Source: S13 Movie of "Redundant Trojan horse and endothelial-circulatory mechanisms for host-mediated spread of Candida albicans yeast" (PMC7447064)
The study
The authors inject C. albicans into the yolk sac of transparent zebrafish larvae at about 32 h post fertilization, image host cells and fungus in the living, anaesthetised animal, and test what phagocytes and blood flow contribute to yeast spread.

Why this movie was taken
It belongs to the tests of heartbeat inhibitors. The larva, Tg(mpeg:GAL4/UAS:nfsb-mCherry)/Tg(mpx:EGFP), was infected with yeast-locked NRG1OEX-iRFP and then bathed in 0.1 mg/ml valproic acid to block blood flow. Red: macrophages (mCherry); green: neutrophils (EGFP); cyan: apparently the far-red yeast (colour inferred, not stated). Top panel: fluorescence only; bottom panel: the same view over transmitted light. Confocal time-lapse starting about 32 h post infection; the printed clock runs from about 1 min to 7 h 45 min (200 frames, so about 2.3 min apart if evenly spaced). Scale bar length not given. No untreated control is shown.

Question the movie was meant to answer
How do macrophages, neutrophils and yeast behave around the infected yolk sac over time in a larva treated to block blood flow?

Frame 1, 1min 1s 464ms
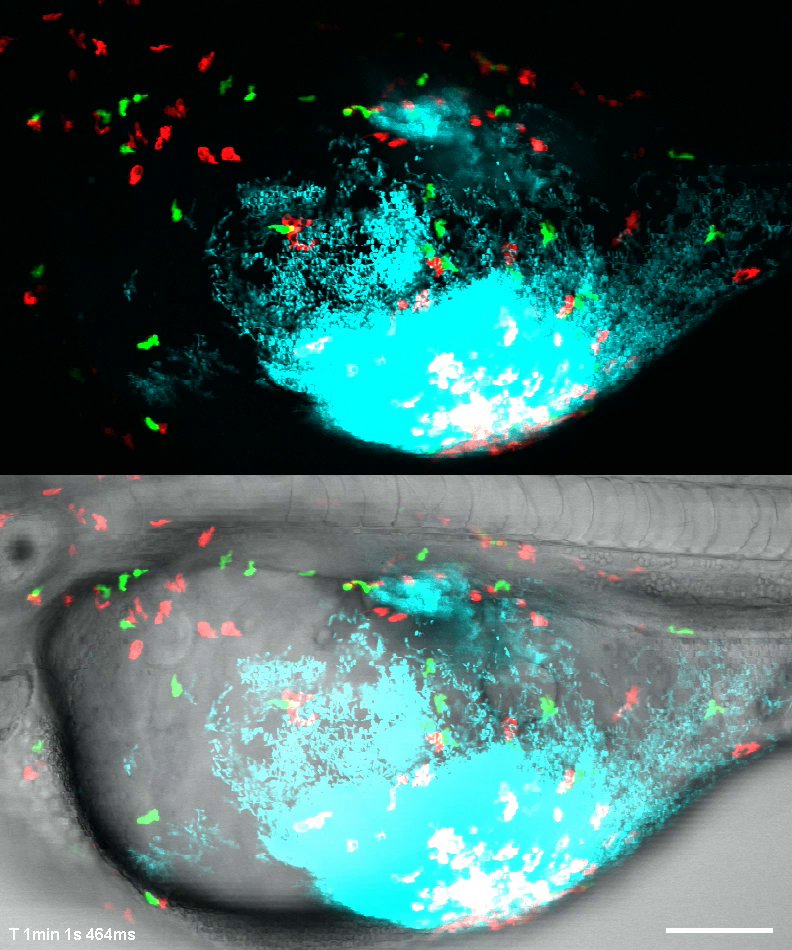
The infected compartment is the yolk sac, a lipid-rich nutrient store enclosed by the yolk syncytial layer and thin skin. Blood normally sweeps over its surface on the way back to the heart, while macrophages and neutrophils patrol the surrounding tissue. The *C. albicans* here overexpresses NRG1, a repressor of filamentation, so it should multiply as yeast and cannot readily break out by growing hyphae. Escape must then depend more on routes such as carriage inside phagocytes or transport in blood. Valproic acid is meant to remove blood flow, leaving phagocyte behaviour to be watched without it; a single frame cannot show whether flow has stopped.

About 32 h after infection, the yeast have already multiplied into a dense ventral mass. A sparser network spreads from it over the mid-yolk, dorsal and anterior to the mass around a small denser patch, and back toward the yolk extension; a separate patch lies below the trunk. Many macrophages coincide with the mass, especially along its ventral side, and a few macrophages and neutrophils sit together at its upper margin, so recruitment is well under way. This overlap could mean engulfed yeast or cells lying over the mass. Other phagocytes remain over the anterior yolk, where yeast are few, and toward the head, mostly without obvious yeast signal, so dissemination is not evident here.

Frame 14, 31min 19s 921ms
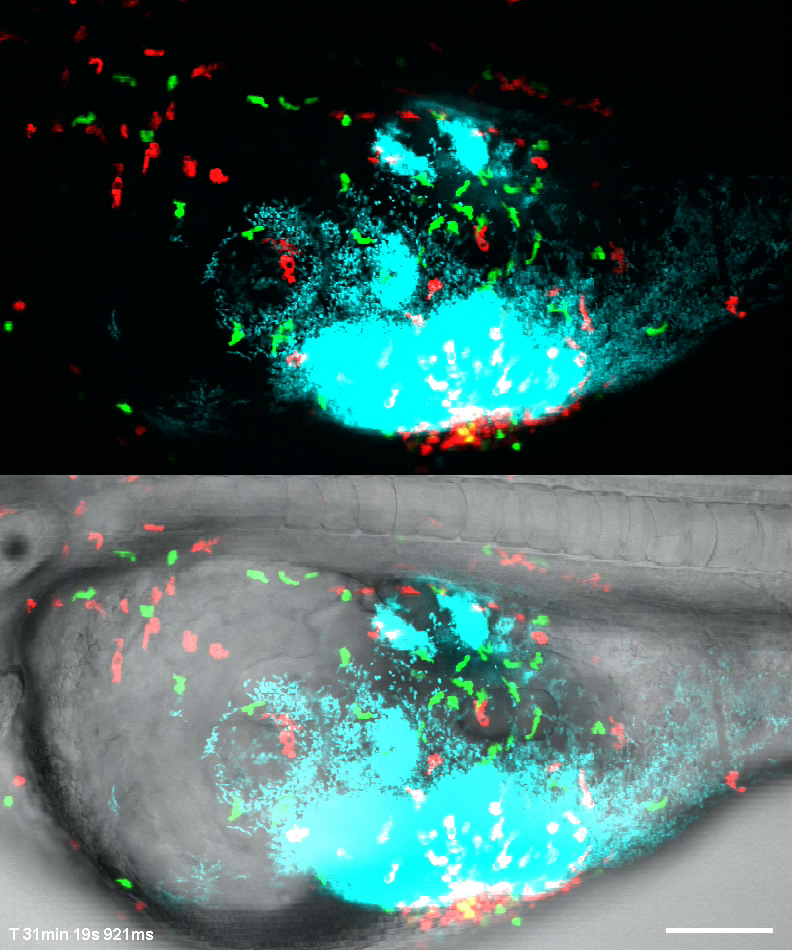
Neutrophils are now converging on the infected yolk, so recruitment is still building. Over 30 min, a handful between the dorsal yeast patch and the main mass become a loose group of more than a dozen, many elongated as crawling cells are. They probably arrive through tissue along chemoattractant gradients, which would not require circulation, but flow itself cannot be judged at this frame interval.

Macrophages behave differently. Most over the anterior yolk stay near their starting places, and one within the sparse yeast holds its position while a neutrophil stays beside it, then leaves. Dark, rounded gaps in this macrophage may be vacuoles.

Ventrally, macrophages and some neutrophils form a cluster just outside the yeast as the mass's lower edge draws inward, so at least some overlap noted earlier probably reflected cells lying over the mass. The dorsal patch separates into two lobes and the yeast network thins nearby. Yolk deformation or a focal shift could explain this as well as clearance; no phagocyte is clearly carrying yeast away.

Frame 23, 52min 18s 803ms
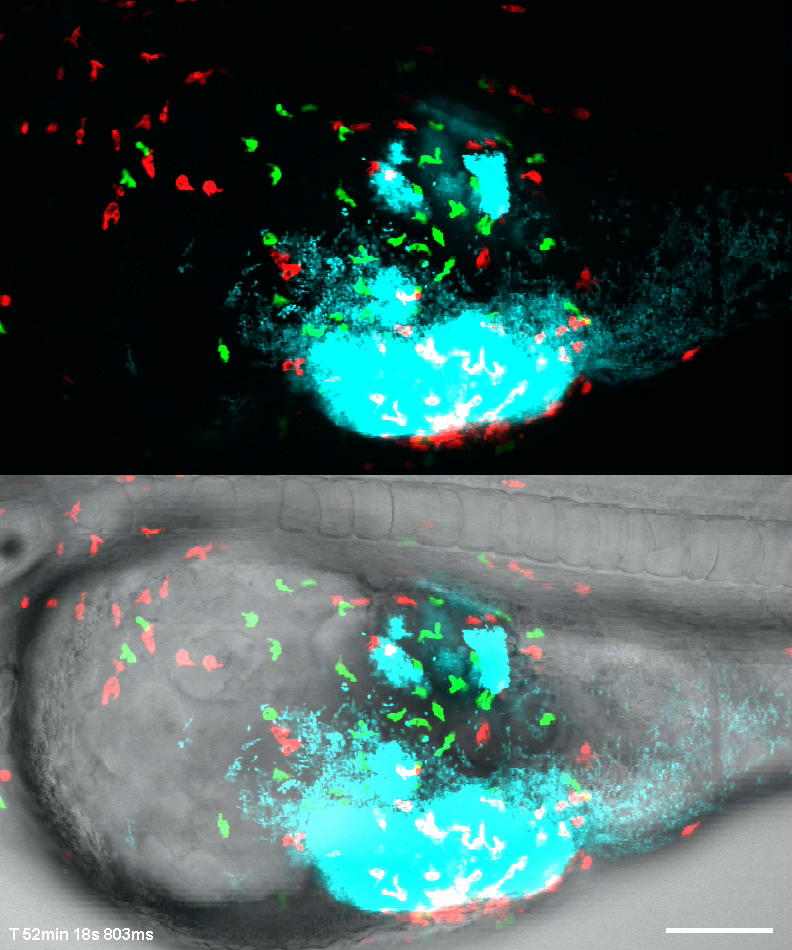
Neutrophils now look less like a still-growing influx than a standing population searching the infection. Roughly as many crawl between the dorsal lobes and the main mass as before, but several have spread into the sparse yeast and along the mass's upper margin. One briefly overlaps a macrophage in the gap, then they separate, so this looks like passing contact. Neutrophils directly over dense yeast could be hidden by its saturated signal.

Macrophages work more locally. One beside the small rounded yeast patch moves onto its edge, where the signals now overlap, possibly as it begins engulfing yeast. Macrophages overlapping the main mass change outline repeatedly and become more elongated or branched, so they are alive and probing. The gap-filled macrophage in the anterior network stays put.

The network's anterior border draws back toward the mass and the dorsal lobes move further apart. The dark yolk around the lobes also changes, favouring yolk deformation, though local killing may contribute. No yeast-laden phagocyte is seen leaving.

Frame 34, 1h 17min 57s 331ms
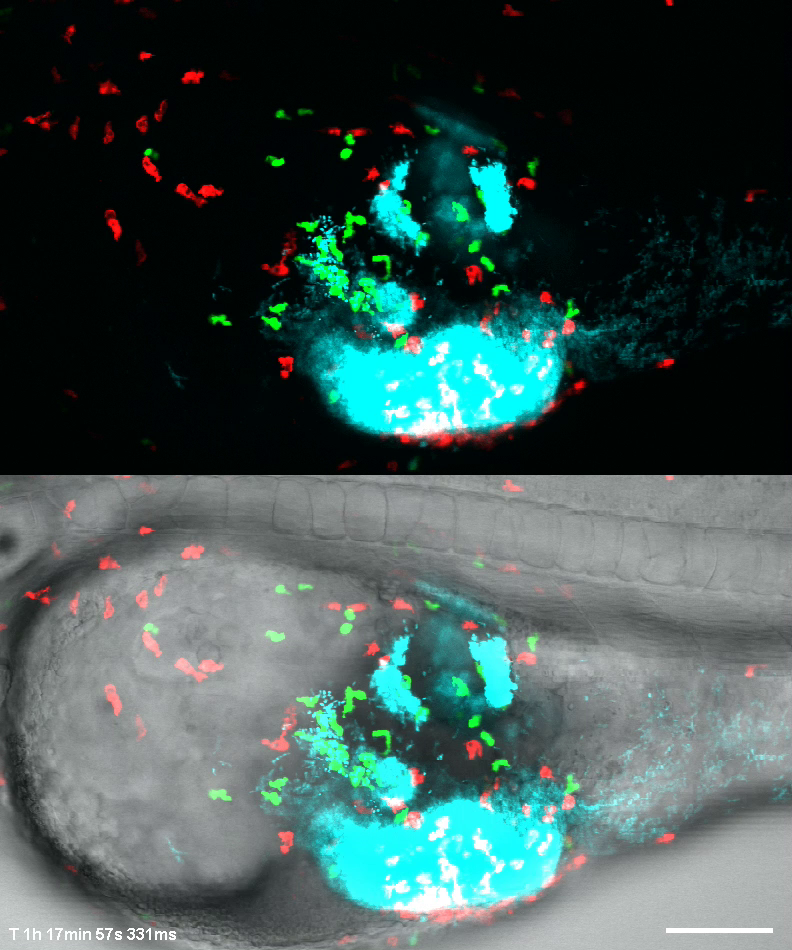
Neutrophils have shifted from dispersed searching to concentrating on one target, the sparse yeast anterior to the small rounded patch. From just after 1 h they pack among these yeast, while the gap below the dorsal lobes holds fewer of them, so much of this is probably redistribution of cells already present. It resembles swarming, which neutrophils in culture direct at *C. albicans* clusters using relayed leukotriene B4 (PMC9576560); no such signal is shown here.

Over the same minutes the broad yeast network shrinks to a compact, granular clump threaded with neutrophils. They may be engulfing or gathering yeast, but the main mass also narrows by about an eighth and the yolk beside it darkens, so tissue contraction probably contributes. Killing cannot be read from this.

The local macrophage does not follow and now lies at the clump's anterior edge. Macrophages over the main mass keep changing outline without a clear trend. A macrophage and neutrophil overlap briefly at the small patch, and no yeast-laden cell is clearly leaving.

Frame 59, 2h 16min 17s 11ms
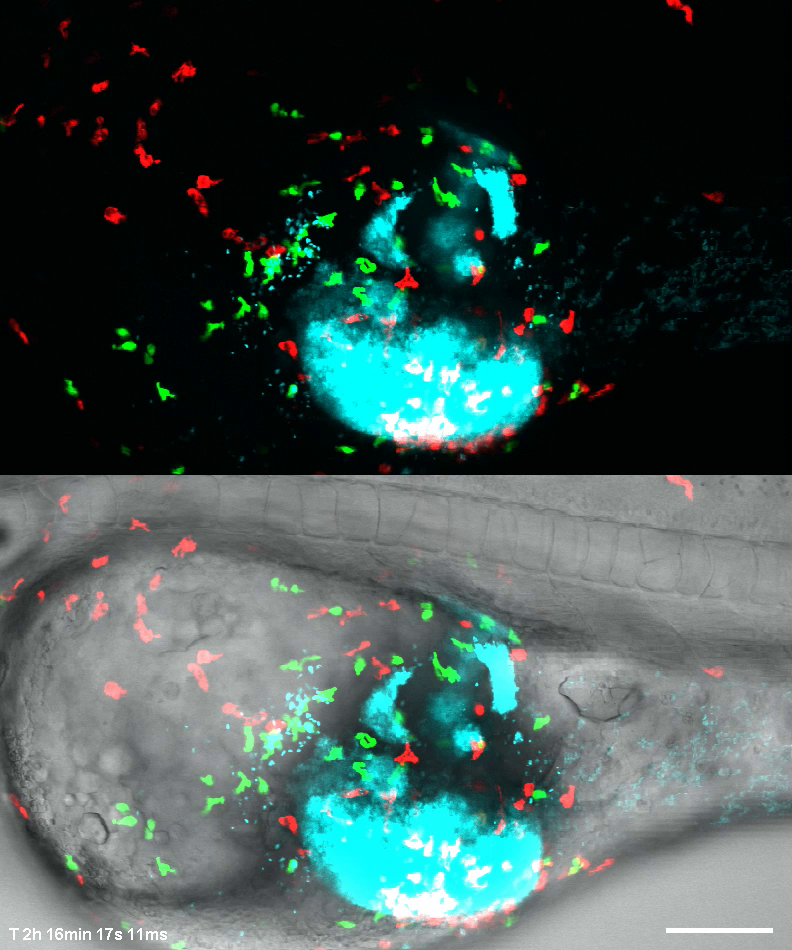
The neutrophil swarm is still in place after an hour, and one neutrophil is now carrying yeast away. Neutrophils stay packed in the anterior clump until about 2 h 10 min and have only begun to thin at its edges, so it remains an active target. At 2 h a neutrophil with bright yeast signal inside its outline touches a yeast-speckled macrophage beside the main mass's anterior edge. It leaves within about 10 min and crawls ventrally some four to five cell diameters, its yeast moving with it. It may have taken the yeast from the macrophage or picked them up nearby; the frames do not separate these.

The clump loosens, and puncta over the anterior yolk roughly double between 1 h 46 min and 2 h 14 min, mostly ventral to it. Carriage therefore explains some of this local spread, though yolk deformation may shed more. No distant seeding is evident.

At the clump, a macrophage, a neutrophil and yeast overlap from about 2 h 12 min onward. The small rounded patch, overlapped by macrophages, fades into the mass, whose upper border becomes more ragged; killing, mixing or a depth change could explain this. Large vacuole-like spaces form in the yolk, suggesting failing yolk integrity from infection, drug or both.

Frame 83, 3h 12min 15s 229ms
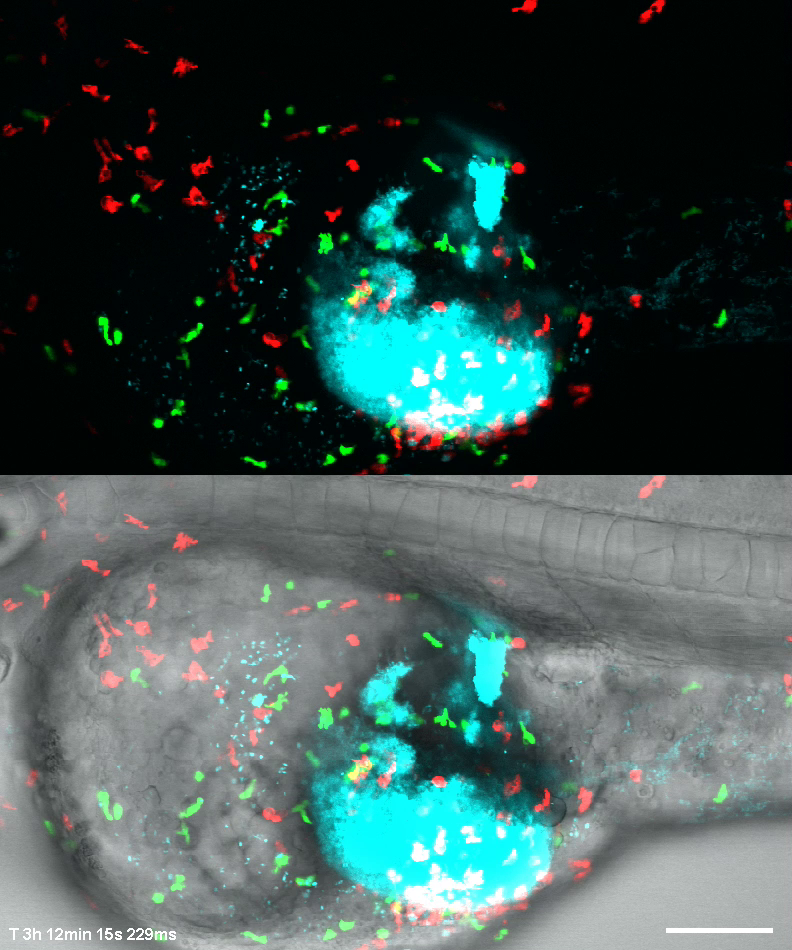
The swarm ends quickly at about 2 h 40 min, and the anterior yeast clump comes apart. Neutrophils had occupied it since just after 1 h; within two or three frames most leave and spread over the anterior yolk, although yeast remain, so they disperse without clearing the target. By 3 h 12 min the clump is a broad scatter of puncta reaching dorsally and over the ventral anterior yolk. Yeast-locked cells cannot crawl, so phagocytes probably drag or release some while yolk deformation shifts others; many puncta lie outside any labelled phagocyte.

The yeast-laden neutrophil reaches the ventral anterior yolk by about 2 h 40 min, roughly seven cell diameters from where it set out. It then nearly stops, keeping its yeast, so it relocates fungus locally and holds it there. The contact at the clump between macrophage, neutrophil and yeast lasts about 30 min in all, until the swarm breaks up. It could reflect shared attack or transfer, though stacking in depth remains possible. A mixed cluster persists at the mass's upper anterior margin.

The main mass does not shrink despite macrophages thickening along its ventral edge and, from about 3 h 5 min, clumping at its anteroventral part, so containment is failing to become clearance. A few phagocytes now reach the yolk extension, where the large vacuole-like space is gone.

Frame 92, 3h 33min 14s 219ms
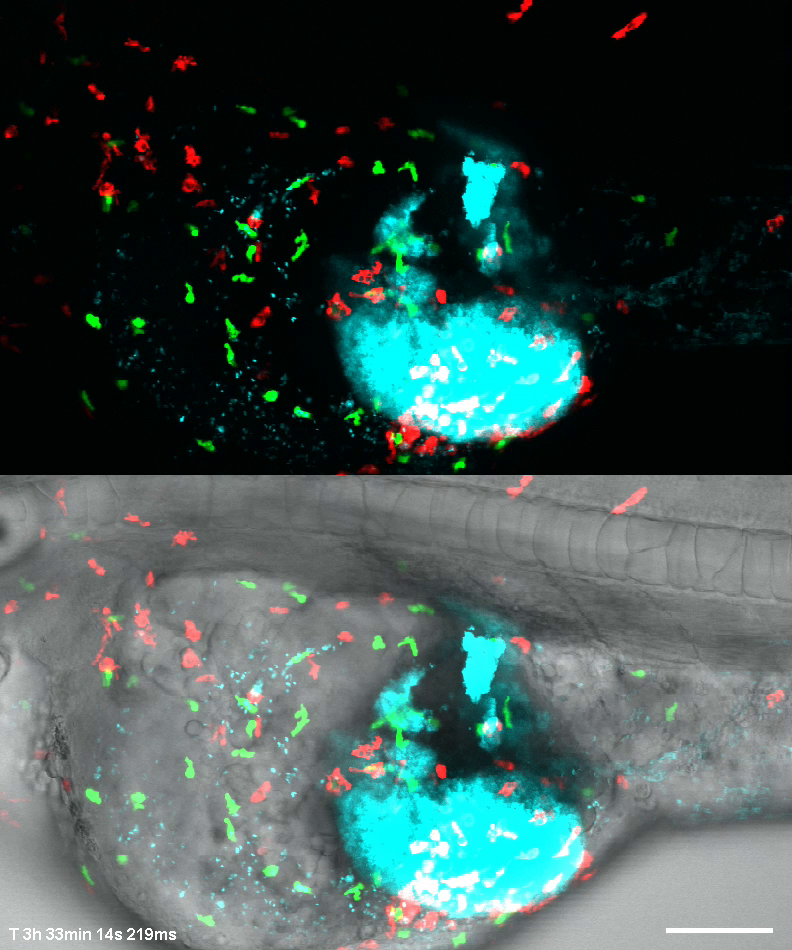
Macrophages are now engaging individual yeast aggregates for longer. One overlaps the brightest remnant of the anterior clump from about 3 h 17 min, though by 3 h 33 min it lies mostly against one side. Another moves onto the small yeast clump below the posterior dorsal lobe from about 3 h 28 min, its signal merging with the yeast. This overlap suggests attempted engulfment more than passing contact, though killing cannot be judged. At the mass's upper anterior margin, the mixed cluster loosens: macrophages spread beyond the yeast, showing dark gaps that could be vacuoles holding lipid or non-fluorescent contents.

Neutrophils settle over the base of the anterior dorsal lobe but elsewhere keep crawling dispersed. One lies along a new line of puncta running dorsally and posteriorly from the anterior clump, possibly dragging yeast. The yeast-laden neutrophil in the ventral anterior yolk still holds its cargo and hardly moves.

The main mass shifts posteriorly, mostly from about 3 h 20 min, while the trunk and dorsal lobes hardly move, and the anterior yolk border becomes ragged and draws inward. The failing yolk is therefore probably relocating yeast in bulk. The macrophages along the mass's ventral edge draw together at its anteroventral corner; clearance remains slight.

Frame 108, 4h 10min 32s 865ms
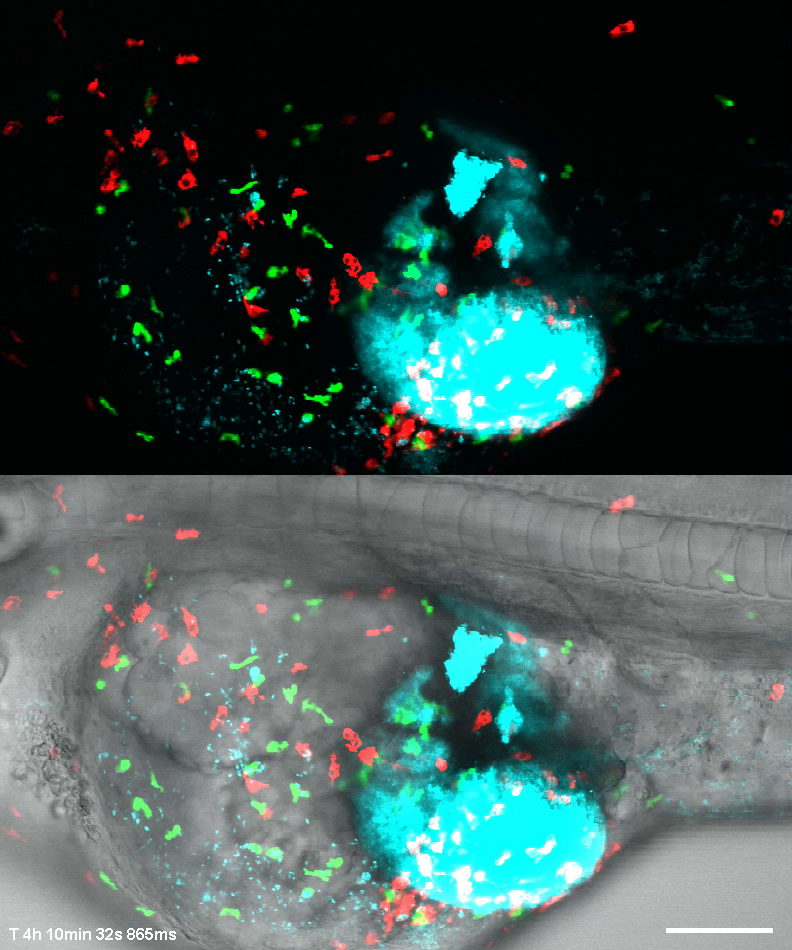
Phagocytes keep sampling the yeast, but contact often fails to become removal. The macrophage on the small clump below the posterior dorsal lobe slides to its anterior edge and by 4 h 10 min stands clear with no obvious yeast signal, while the clump persists. The macrophage at the brightest anterior remnant also comes to lie beside it, leaving the yeast outside. By contrast, nearer the main mass a macrophage, at first with a neutrophil on it, takes up yeast signal from about 3 h 42 min and keeps it while moving only about one cell length. The ventral neutrophil likewise still holds yeast, so both cell types retain fungus locally.

The main mass again shifts posteriorly, while the posterior dorsal lobe moves and tilts anteriorly. These opposing movements favour yolk deformation, as do the deepening folds in the anterior yolk. As the mass slides away, a compact macrophage cluster is left protruding from its anteroventral corner. Puncta over the anterior yolk increase further, without clear distant seeding.

Unlabelled round cells, already visible along the anterior yolk border, now form a pile near the heart. Individual cells keep their places between frames more than 2 min apart, so little is sweeping them along. They may be pooled blood cells, consistent with stalled flow, though it was not measured.

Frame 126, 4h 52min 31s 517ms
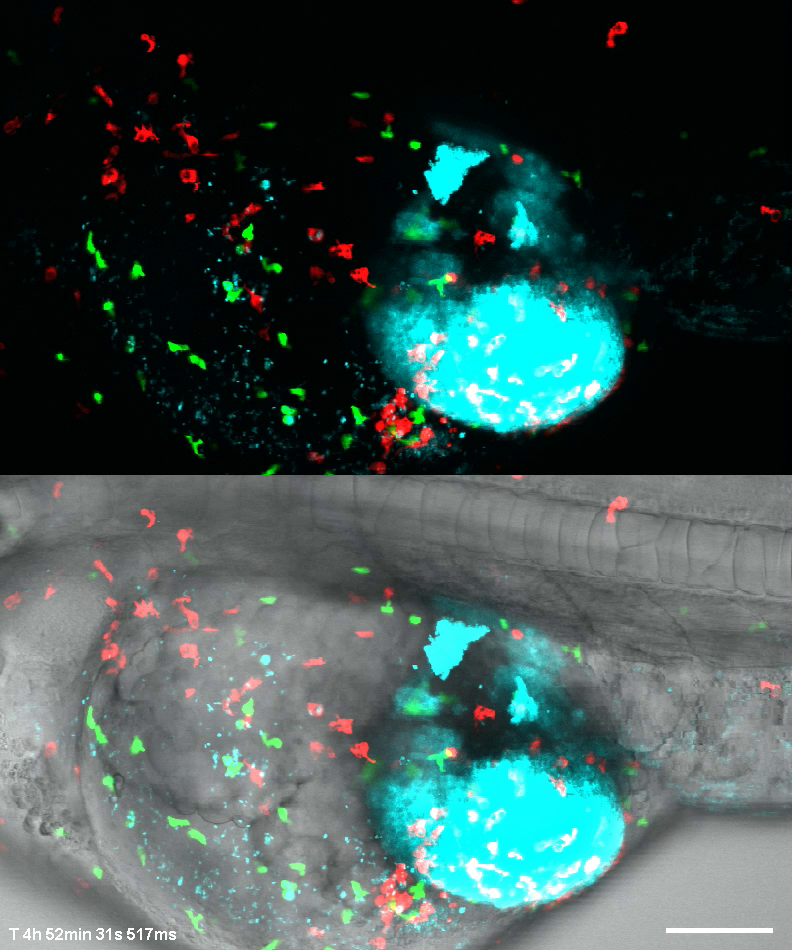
A macrophage is now carrying yeast, but only a short way. The cell that has held yeast signal since about 3 h 42 min moves dorsally by about three cell lengths, roughly half of it by 4 h 31 min and the rest by about 4 h 46 min. The signal stays enclosed in its outline while neighbouring macrophages move a third as far or less, so yolk movement alone does not explain it. This strengthens the case for engulfment; the yeast could still be alive inside.

Neutrophils keep crawling among the scattered puncta. One in the ventral anterior yolk continues to hold yeast almost in place, and by 4 h 52 min a few others overlap yeast in the remnant clump, possibly engulfing them. The macrophage beside the posterior dorsal clump extends a process onto it around 4 h 31 min, then stands clear, with no obvious loss of yeast.

The main mass slides further posteriorly as the large dorsal lobe moves anteriorly, again favouring yolk deformation over clearance. From about 4 h 24 min a few faint puncta lie just in front of the anterior yolk border, a small local spill by an unseen route. Round cells still lie piled near the heart, with a neutrophil among them by the end, consistent with stalled flow but not proof of it.

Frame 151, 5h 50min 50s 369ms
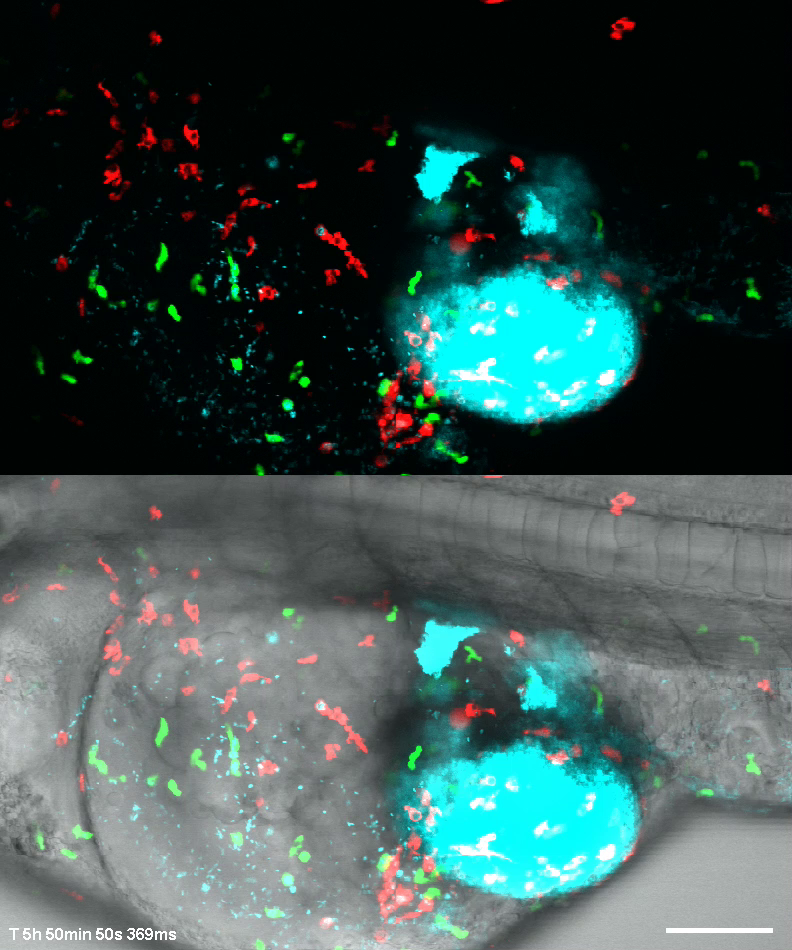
A macrophage at the main mass's upper margin appears to be dying. Just after a neutrophil briefly overlaps it at 4 h 52 min, a dim, smooth sphere appears around its still-sharp core and by about 5 h is 1.6 times as wide as the cell was; the core then fades into it. Swelling of this kind fits lytic death, as in the pyroptosis described for macrophages that have ingested *C. albicans* (PMC4072798), but no death marker is shown. Defocus alone is less likely, because the core stayed sharp as the sphere formed. The sphere drifts dorsally, and another macrophage touches it from about 5 h 41 min.

Other macrophages keep yeast enclosed without visibly clearing the infection. The one that carried yeast dorsally still has signal inside, and two neighbours stretch toward it until the three form a chain, probably drawn by the same cues.

Neutrophils regroup on the anterior remnant and one or more stay over it to the end of this period, some overlapping yeast, while it loosens further. Puncta line up along and just outside the anterior yolk border, and several neutrophils lie beyond it near the heart, none clearly carrying yeast. The patch beneath the large dorsal lobe fades, but the main mass persists and keeps sliding posteriorly, so clearance or a depth change could explain that loss.

